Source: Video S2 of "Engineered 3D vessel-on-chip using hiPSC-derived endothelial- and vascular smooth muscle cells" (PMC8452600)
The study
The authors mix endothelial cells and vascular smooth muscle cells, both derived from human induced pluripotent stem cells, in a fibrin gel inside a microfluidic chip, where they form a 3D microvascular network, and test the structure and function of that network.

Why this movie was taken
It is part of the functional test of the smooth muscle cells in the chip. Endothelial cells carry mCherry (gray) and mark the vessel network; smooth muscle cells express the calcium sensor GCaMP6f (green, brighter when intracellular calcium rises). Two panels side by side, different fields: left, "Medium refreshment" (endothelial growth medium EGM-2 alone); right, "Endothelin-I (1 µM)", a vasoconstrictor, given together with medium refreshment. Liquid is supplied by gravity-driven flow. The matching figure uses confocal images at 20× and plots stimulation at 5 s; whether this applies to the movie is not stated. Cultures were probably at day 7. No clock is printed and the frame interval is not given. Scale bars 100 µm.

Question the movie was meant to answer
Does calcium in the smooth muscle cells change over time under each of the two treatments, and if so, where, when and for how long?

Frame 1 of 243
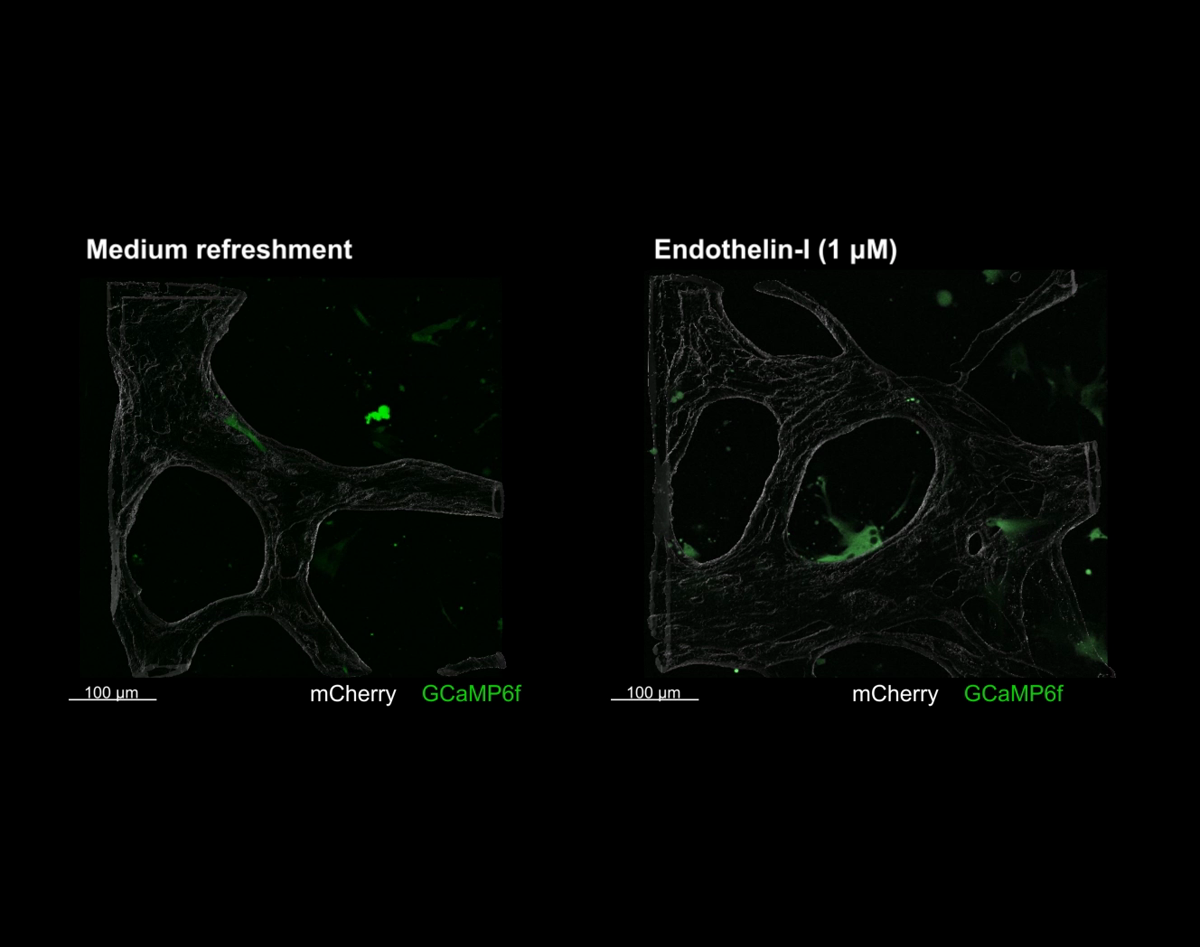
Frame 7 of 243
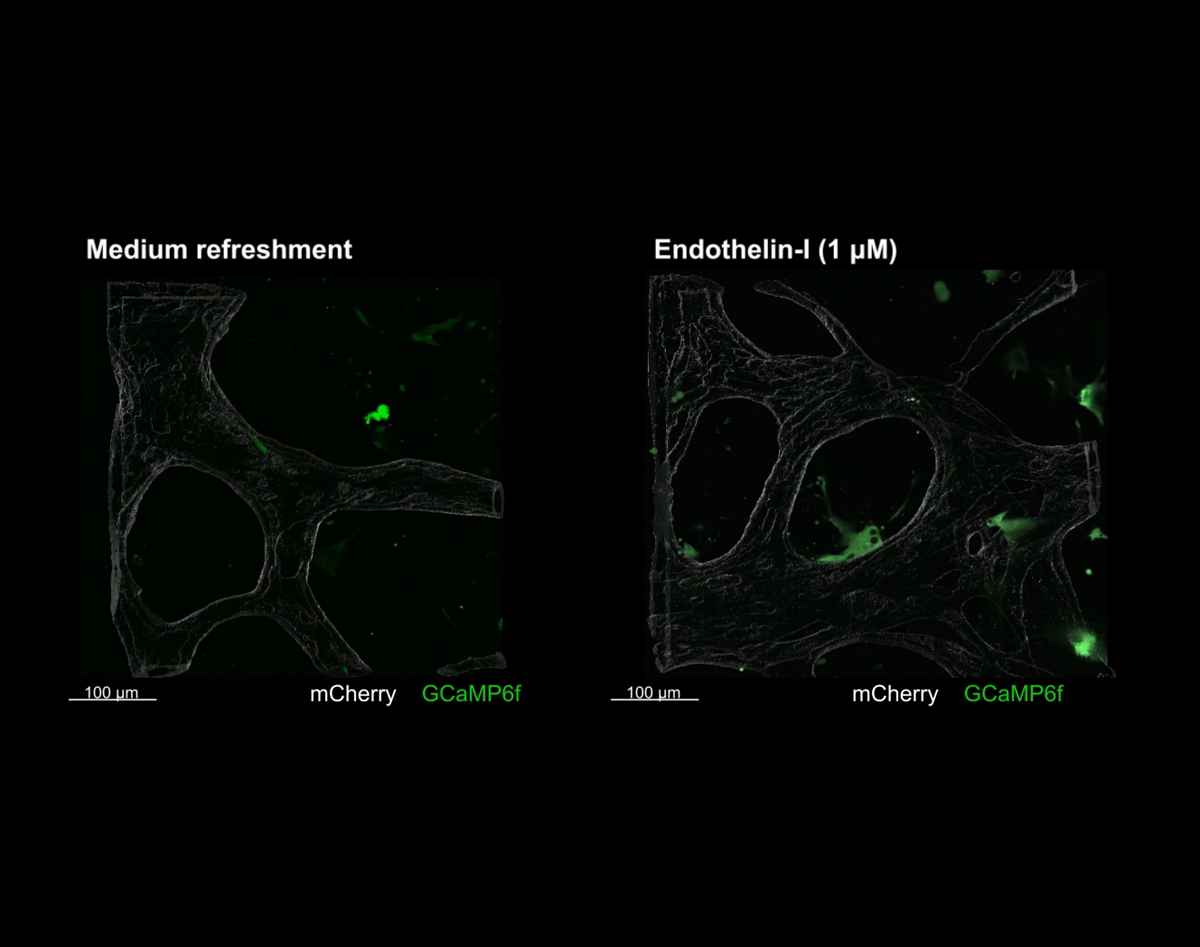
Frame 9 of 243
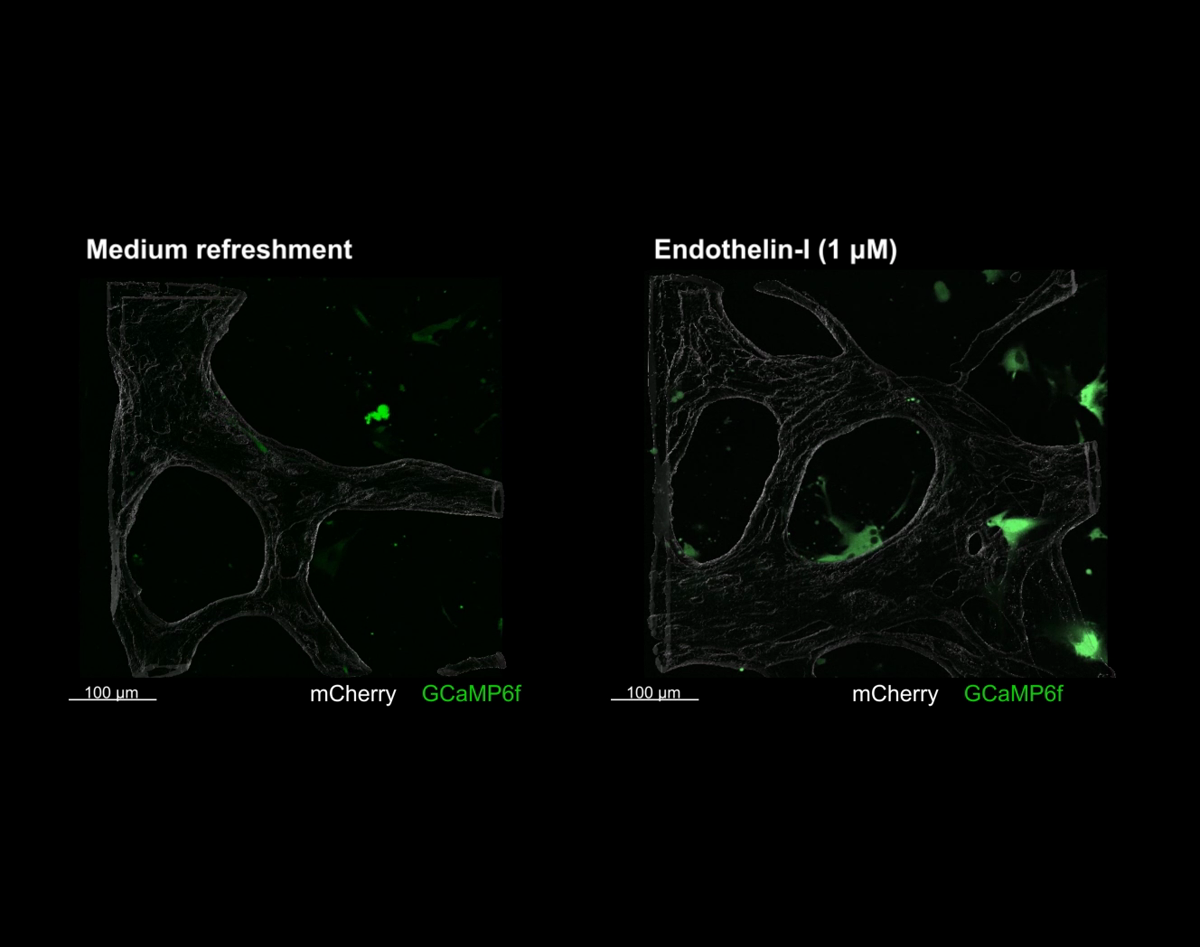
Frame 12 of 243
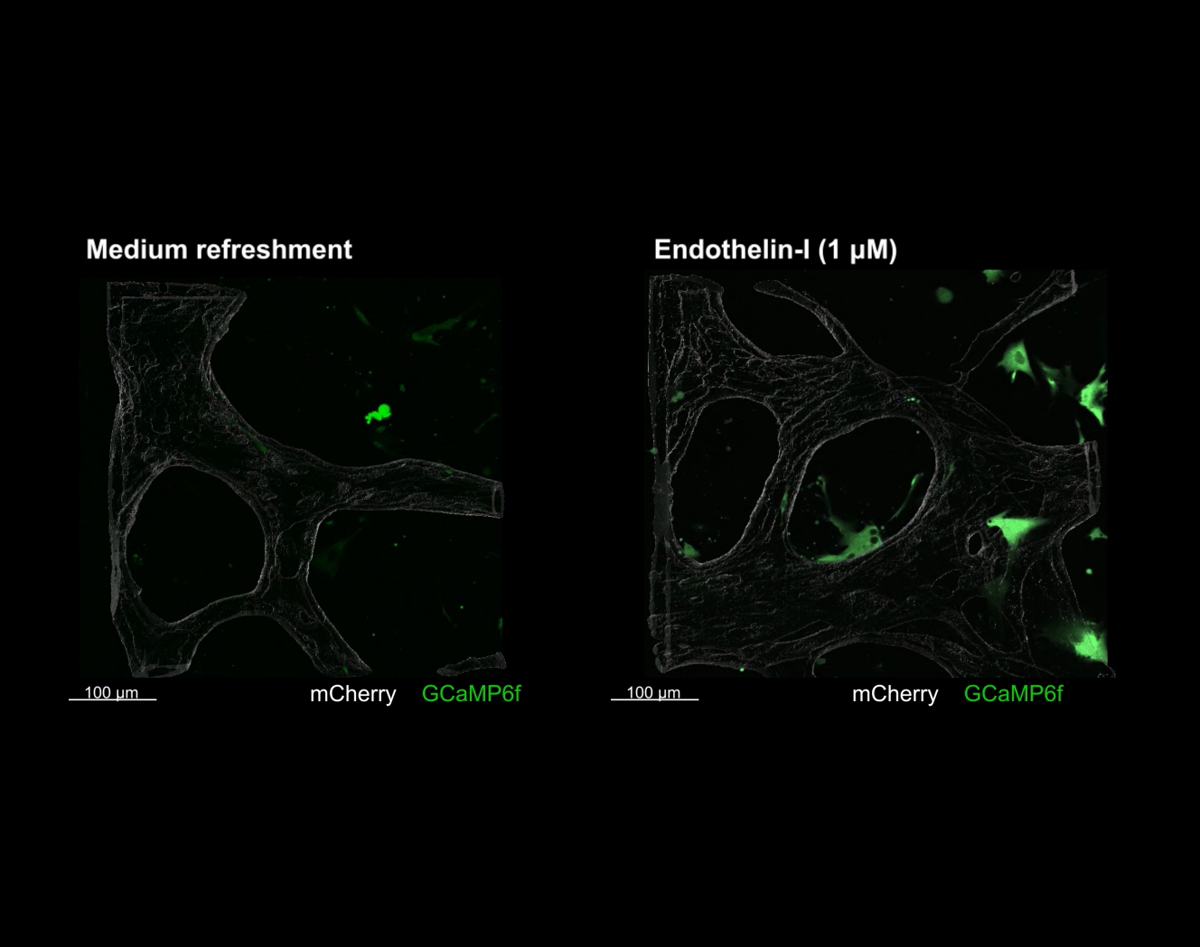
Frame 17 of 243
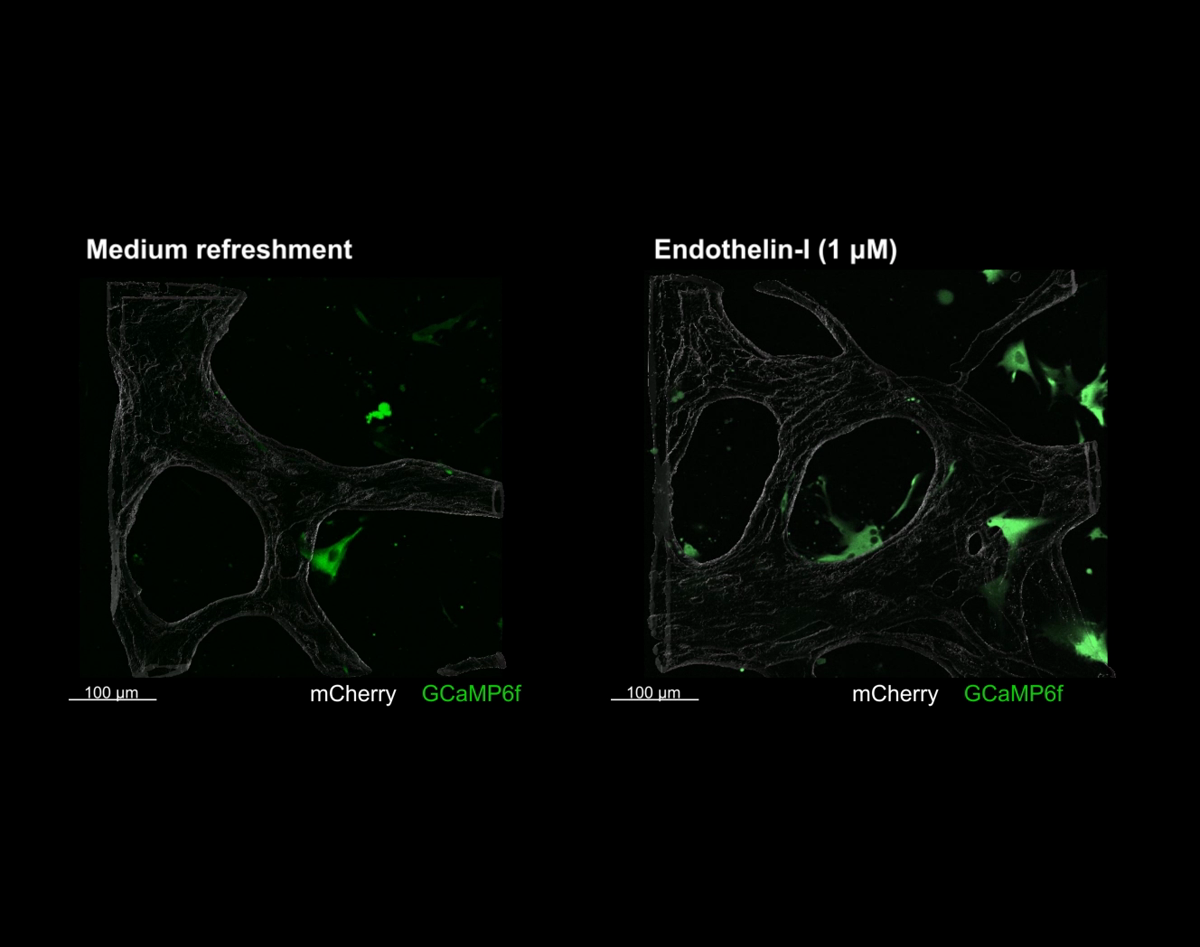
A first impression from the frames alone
Repeating calcium waves from one fixed end of a mural cell, with lengthening pauses. Seen: GCaMP6f signal returns at least four times (peaks near 30, 77, 147 and 237), after an earlier wave already fading at frame 1. Each release starts at the trunk end and drains last at the side-branch end. The intervals lengthen (47, 70, 90 frames), and crossing took about 2 frames for the first full wave, more for the next, 9 for the third and 6 for the last. Known: regenerative store release often starts at a preferred site rich in IP3 or ryanodine receptors. Inference: the cell may be a spontaneous pacemaker whose drive fades, or its rhythm may be set by gravity-driven flow that weakens as reservoirs equalise, making it a possible flow sensor. The wave under way before the disturbance favours spontaneous activity, with flow modulating the rate.

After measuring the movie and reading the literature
Repeating calcium waves in one vessel-wall cell
In the medium-only control, one muscle cell on the vessel wall repeatedly fired calcium waves from the same end with longer pauses each time, but it was probably already active before medium was added, and such waves are well known in smooth muscle.

The cause of this rhythm cannot be tested here: there is one cell, no blocker and no flow control. What can be tested is whether the waves are real, and they are.

A spindle-shaped smooth muscle cell on the vessel wall, in the field given only fresh medium, fires again and again. A kymograph shows a wave already dying at frame 1 and four more, peaking at 30, 77, 148 and 237. Peaks stand far above noise, nothing saturates, and neighbours do not follow. Three of the five waves show a clear front from the trunk end; the first shows only its fall in the same direction, and the second is almost synchronous. Onset intervals are 41.5, 69.6 and 89.3 frames, lengthening as the reader said.

The Methods give 5 s at rest, liquid, then 160 s. If the movie spans all of it, a frame is about 0.68 s. A disturbance appears in both panels at frames 4-8, so the first wave probably precedes the liquid, half an hour after the last refreshment. That favours spontaneous activity over flow.

One contrast was not drawn out. Trunk-to-tip lag is 8.25 frames before addition, 1.25 for the next wave, then 6.0, 7.75 and 6.0: on the inferred clock about 8 µm/s, at least 50, then 10-14. The fast wave is also the largest and falls among other cells' first responses. I read this as a spontaneous cell driven harder for a moment by fresh medium. A second repeating wall spindle, under endothelin, also starts near-synchronously and then makes slower waves. Published work says speed and frequency rise with activation.

Several results go against a wider claim. The second spindle's pauses do not lengthen, and five of the eleven other cells measured spread slowly even in their first response. Three rising intervals occur by chance one time in six. Gel displacement, a weak proxy for flow, settles early, and the authors think shear too slow.

Figure 3D averages the repeats into one hump. Figure S3D plots repeated single-cell spikes in 2D, mostly after endothelin, without discussion in the passages found. Repeated waves from preferred sites are established in native arterioles. This is a real but ordinary behaviour in a new setting, useful mainly as a warning that at least one cell in the medium-only control was probably already firing.

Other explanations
For the lengthening:
1. Flow sensor, rate set by decaying gravity flow, about 10%. For: follows addition of liquid. Against: active before addition; authors judge shear too slow to stimulate; small median gel displacement (about 0.7 px) settles by about frames 25-30 while intervals keep lengthening, though this is a weak proxy, not flow.
2. Fading chemical drive from fresh EGM-2, about 40%. For: authors favour medium factors; rest level falls. Against: no wash-in control.
3. Irregular firing with chance ordering, about 40%. For: 3 intervals, 1 cell; region 26 does not lengthen.
4. Slow recovery after the large release (depletion, desensitisation), about 10%. Against: the largest release precedes the shortest later pause.
For the waves themselves:
5. Two overlapping cells, or a signal from a neighbour beyond the trunk end, about 10%. The front is continuous over about px 15-53, but the first 15 px rise together and resolution is low.
6. Focus or display artefact, under 3%: the front moves along the cell and neighbours do not follow. The frame 4-8 disturbance is real in other regions but comes before the four main waves.

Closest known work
Nearest: PMC2638024 (passages read): spontaneous sparks, travelling waves and oscillations in smooth muscle of intact rat retinal arterioles, often starting from spark sites; cites frequent-discharge sites in other vascular muscle. Same: spontaneous repeats from preferred sites. Differs: native tissue, much faster rhythm. Left as new: only the setting (a human stem-cell-derived cell in a vessel chip, medium control) and, in 1 cell, rising pauses with a near-synchronous wave among slow ones.
PMC3567057 (passages read): repetitive asynchronous waves along vascular muscle; 2-30 µm/s in intact smooth muscle; speed and frequency rise with activation. Same: slow speeds here (8-14 µm/s). Differs: endothelin, rat cells.
PMC12126608: repetitive IP3-receptor waves after voltage-dependent entry. Differs: high potassium.
PMC13762476: spontaneous sparks starting waves in mouse arterial cells.
PMC8294852: spontaneous calcium events in brain mural cells in vivo and in slices.
PMC6449838, same laboratory's 2D assay: wave-like oscillations after vasoconstrictors, as background only in the passage returned.
PMC11648816, chip protocol: keyword search returned no calcium passage.

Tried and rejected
Flow decay from drifting gel puncta: too small and uncalibrated, neither proves nor excludes flow. Wall movement at each wave: mCherry layer does not change, so not measurable. Shared rhythm: no synchrony with regions 19, 26 or 39. Lengthening as a general rule: fails in region 26. Fast first response as a general rule: fails in 5 of the 11 other cells measured, which spread over 6-12 frames. Region 22 looked like a slow wave but is a moving speck. Bleaching as cause of falling amplitude: rest level drops only slightly and the last wave is not the smallest. Early crops missed or cut the cell; the measurements that count are checks. Searches for calcium oscillations in vessel chips returned no matching report.

